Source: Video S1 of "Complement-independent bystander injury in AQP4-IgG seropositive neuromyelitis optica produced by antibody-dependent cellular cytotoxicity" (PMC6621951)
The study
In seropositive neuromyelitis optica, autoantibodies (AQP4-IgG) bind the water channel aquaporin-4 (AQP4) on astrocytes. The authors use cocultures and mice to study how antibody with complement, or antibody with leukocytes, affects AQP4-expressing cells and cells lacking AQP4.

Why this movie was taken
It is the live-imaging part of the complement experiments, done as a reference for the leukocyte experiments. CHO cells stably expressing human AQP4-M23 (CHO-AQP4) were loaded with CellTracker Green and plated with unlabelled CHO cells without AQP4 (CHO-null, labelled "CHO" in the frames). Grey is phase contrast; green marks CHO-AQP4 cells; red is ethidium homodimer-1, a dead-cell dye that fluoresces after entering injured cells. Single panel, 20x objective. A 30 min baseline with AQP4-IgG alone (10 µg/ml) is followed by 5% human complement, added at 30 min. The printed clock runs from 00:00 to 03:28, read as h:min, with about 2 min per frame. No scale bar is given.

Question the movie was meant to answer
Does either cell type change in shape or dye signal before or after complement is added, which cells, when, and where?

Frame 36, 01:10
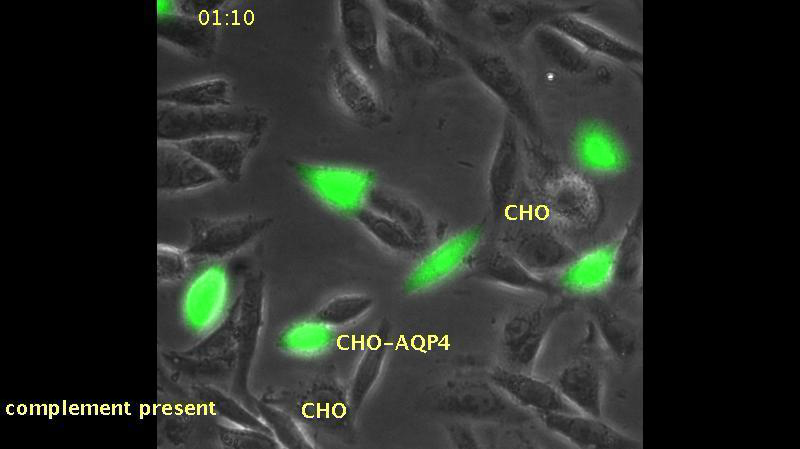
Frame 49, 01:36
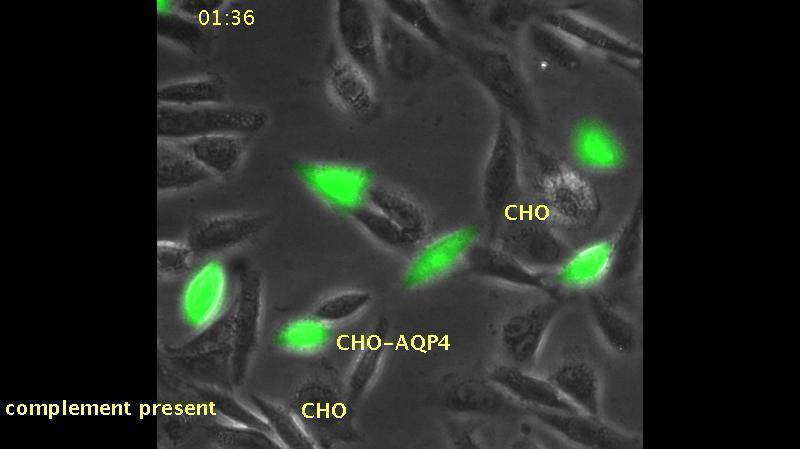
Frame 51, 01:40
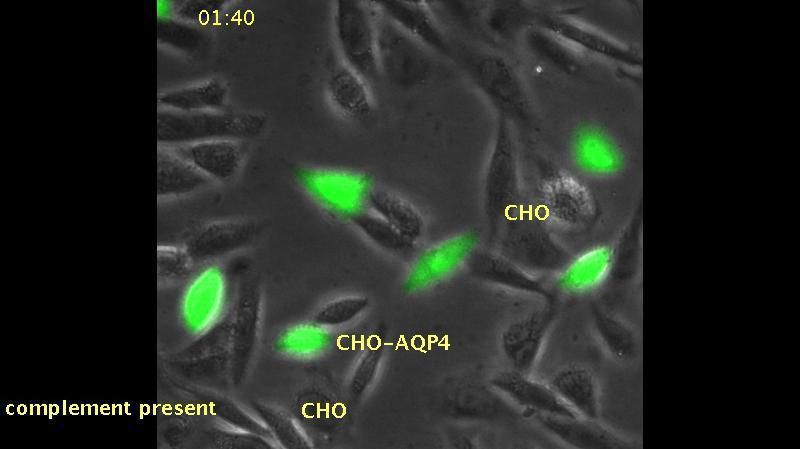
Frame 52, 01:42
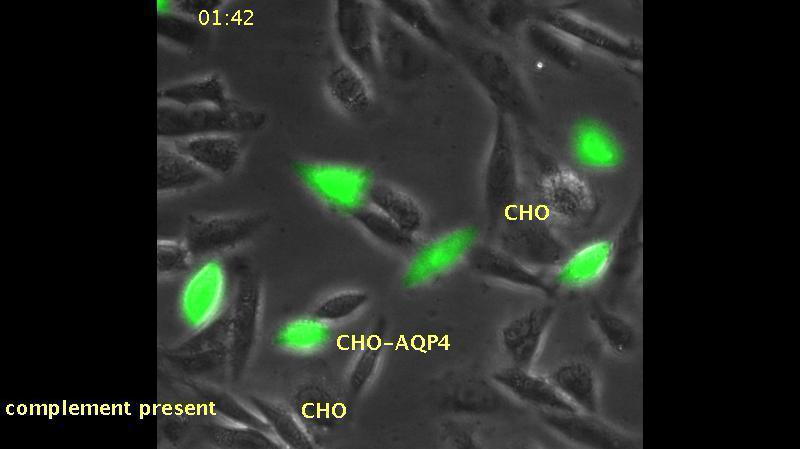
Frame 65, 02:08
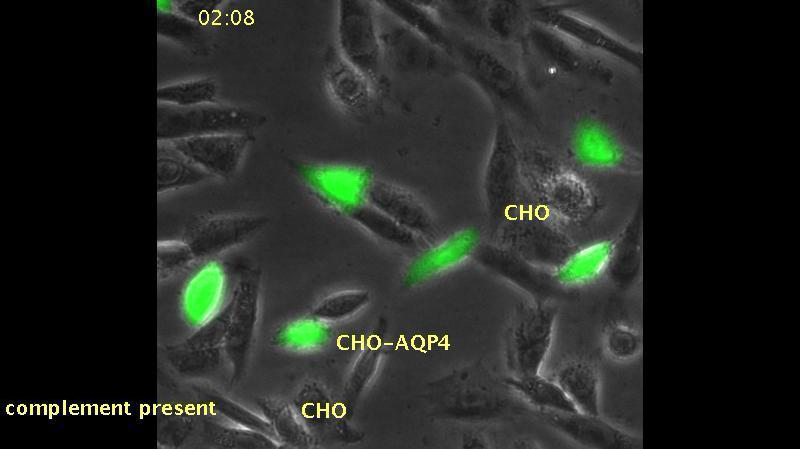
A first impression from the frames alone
A phase-bright perinuclear granule ring appears within about 20 min of complement and lasts almost 2 h before lysis. Seen: the cell has a smooth perinuclear zone until about 00:46, gains a granular ring from about 00:48 that is strong by 01:10, and the ring coarsens outward from about 02:26 before blebbing at 02:36. It is the earliest lasting difference between individual cells after complement. Established: nucleated cells can remove membrane attack complexes by endocytosis and shedding. Inference: the granules may be endosomes loaded with pores, swollen lysosomes, mitochondria or ER vacuoles caused by calcium entry; lysis would come when removal or ion balance fails. Large serum uptake or stress is equally compatible.

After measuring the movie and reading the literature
A bystander cell contracts and brightens before lysis
In one cell of one movie, a flat cell lacking the antibody's target gained a bright halo around its nucleus within about 10 to 20 minutes of complement, drew in at one margin, turned granular and burst about two hours later; whether complement caused the early change was not tested.

The tests that would show complement caused this change, an inactive-complement control and markers in this cell, are absent from the two movies. What follows is one well-measured cell.

A flat CHO-null cell between two antibody-coated targets brightens around its nucleus soon after complement. Its annulus was 8 grey levels above background during the antibody-only baseline, 37 in frames 24-35 and 52 in frames 36-60. Of four other null cells, three did not brighten over that time; one rose slowly from 5 to 21. Complement addition itself shifted the stage, doubled background and halved contrast, so I compare cells within the same frames.

The description needs correcting. A smooth halo is already growing at about 00:40-00:44; grains become distinct near 01:00 and coarsen steadily. Fine perinuclear granules were there before complement. On the one side that could be measured, a dark edge moves about 11 px inward between frames 24 and 47 in fixed coordinates. This is how a spread cell looks in phase contrast when its centre thickens and its margin withdraws. Blebs follow at frame 79 and dye at frame 83.

Three null cells became bright and granular, and two of them lysed. The lower-left cell had roughly an hour's lead; the top cell stayed dye-free to the end. So the state is neither unique nor a sure sign of lysis. A null cell beside targets did not change, so nearness alone does not predict it. In the NK movie, two of two killed null cells changed abruptly, with dye about 6-9 frames later; that is another mechanism, not a complement control.

I put sub-lytic pore injury with contraction, then organelle swelling or vacuolation, at about one half. C5b-9 is found on null cells near targets, and deaths were not seen without target antibody, complement or targets, though those controls score death, not early shape. Perfringolysin and pneumolysin give comparable contraction. Contraction caused by serum or long imaging stands at about a quarter. Vesicles loaded with attack complexes are documented elsewhere, over hours; the smooth halo and edge withdrawal that come first make them less likely as the opening event, but no marker tests them.

The complement Results, all Methods and Fig. 1 do not mention this prelude. The nearest paper opened, from the same group, reports neuron bystander injury before dye uptake. What remains new is the order and length of the sequence in one CHO-null cell.

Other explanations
1. Serum- or stress-driven contraction (5% serum, long imaging in saline): about 0.25. For: top cell and cell 600,380 brighten without dye; labelled targets also narrow with brighter halos by eye. Against: 3 of 4 comparison cells do not brighten during frames 16-78, and the ring cell goes on to lyse. No control excludes it.

2. Endosomes or lysosomes loaded with attack complexes: about 0.1. For: endocytosis and inward vesiculation of C5b-9 are established. Against: a smooth halo with edge withdrawal comes first; the RPE endosome data are at hours. Not tested: no marker.

3. Cell already unwell or about to divide: about 0.12. For: its nucleus was already shifting a few pixels in the baseline (hand positions). Against: baseline brightness is steady (SD 1.2) and no division follows.

4. Focus, turbidity or display artefact: about 0.03. The frame-16 step is one; the later rise is specific to this cell.

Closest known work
Nearest: PMC6198534 (opened, passages), same group, astrocyte-neuron cocultures imaged every 2 min with AQP4-IgG and complement. Same: bystander injury visible before dye uptake; astrocytes rearrange and only a subset lyse. Differs: neurite blebbing, no perinuclear halo or grains, no CHO cells. Left as new: the order halo, edge withdrawal, grains, lysis and its roughly 2 h length, in one CHO-null cell.
PMC6669444 (opened, passages): perfringolysin in HeLa, contraction then perinuclear actomyosin and ER vacuoles; different pore, shorter exposure.
PMC3210454 (opened, passages): pneumolysin, astrocyte retraction within 30 min; different pore.
PMC4574521 (opened, passages): C5b-9 endocytosis in RPE cells, over hours, cells survive.
PMC6467965 (opened, passages): review of C5b-9 removal and organelle damage.
PMC5829068 (opened, passages): sub-lytic complement and necroptosis proteins; no such morphology in the passages read.
PMC6621951: source.

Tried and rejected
- Drift, focus, repeated frames: one stage jump and a contrast loss near frame 16, no repeats; they do not explain a rise in one cell over the next 20 frames.
- Ring unique to one cell: rejected; 2 other null cells become bright and granular, later.
- Ring predicts lysis: not supported; 2 of 3 lysed.
- Nearness to targets is enough: not supported; cell 545,250 stayed flat.
- Radial edge at frame 25: dropped, as shallow as baseline. Rechecked in fixed coordinates.
- Shrinking nucleus: not measured, so not claimed.
- Automatic dye onsets for the left target (frame 91) and the target at 600,180 (frame 83) were discarded: printed arrows and the neighbour's dye enter those boxes.
- NK movie: 2 of 2 killed null cells change texture abruptly and show dye about 6-9 frames later.
- The top cell's annulus includes a neighbour's edge halo; only its late images and lack of dye are used.

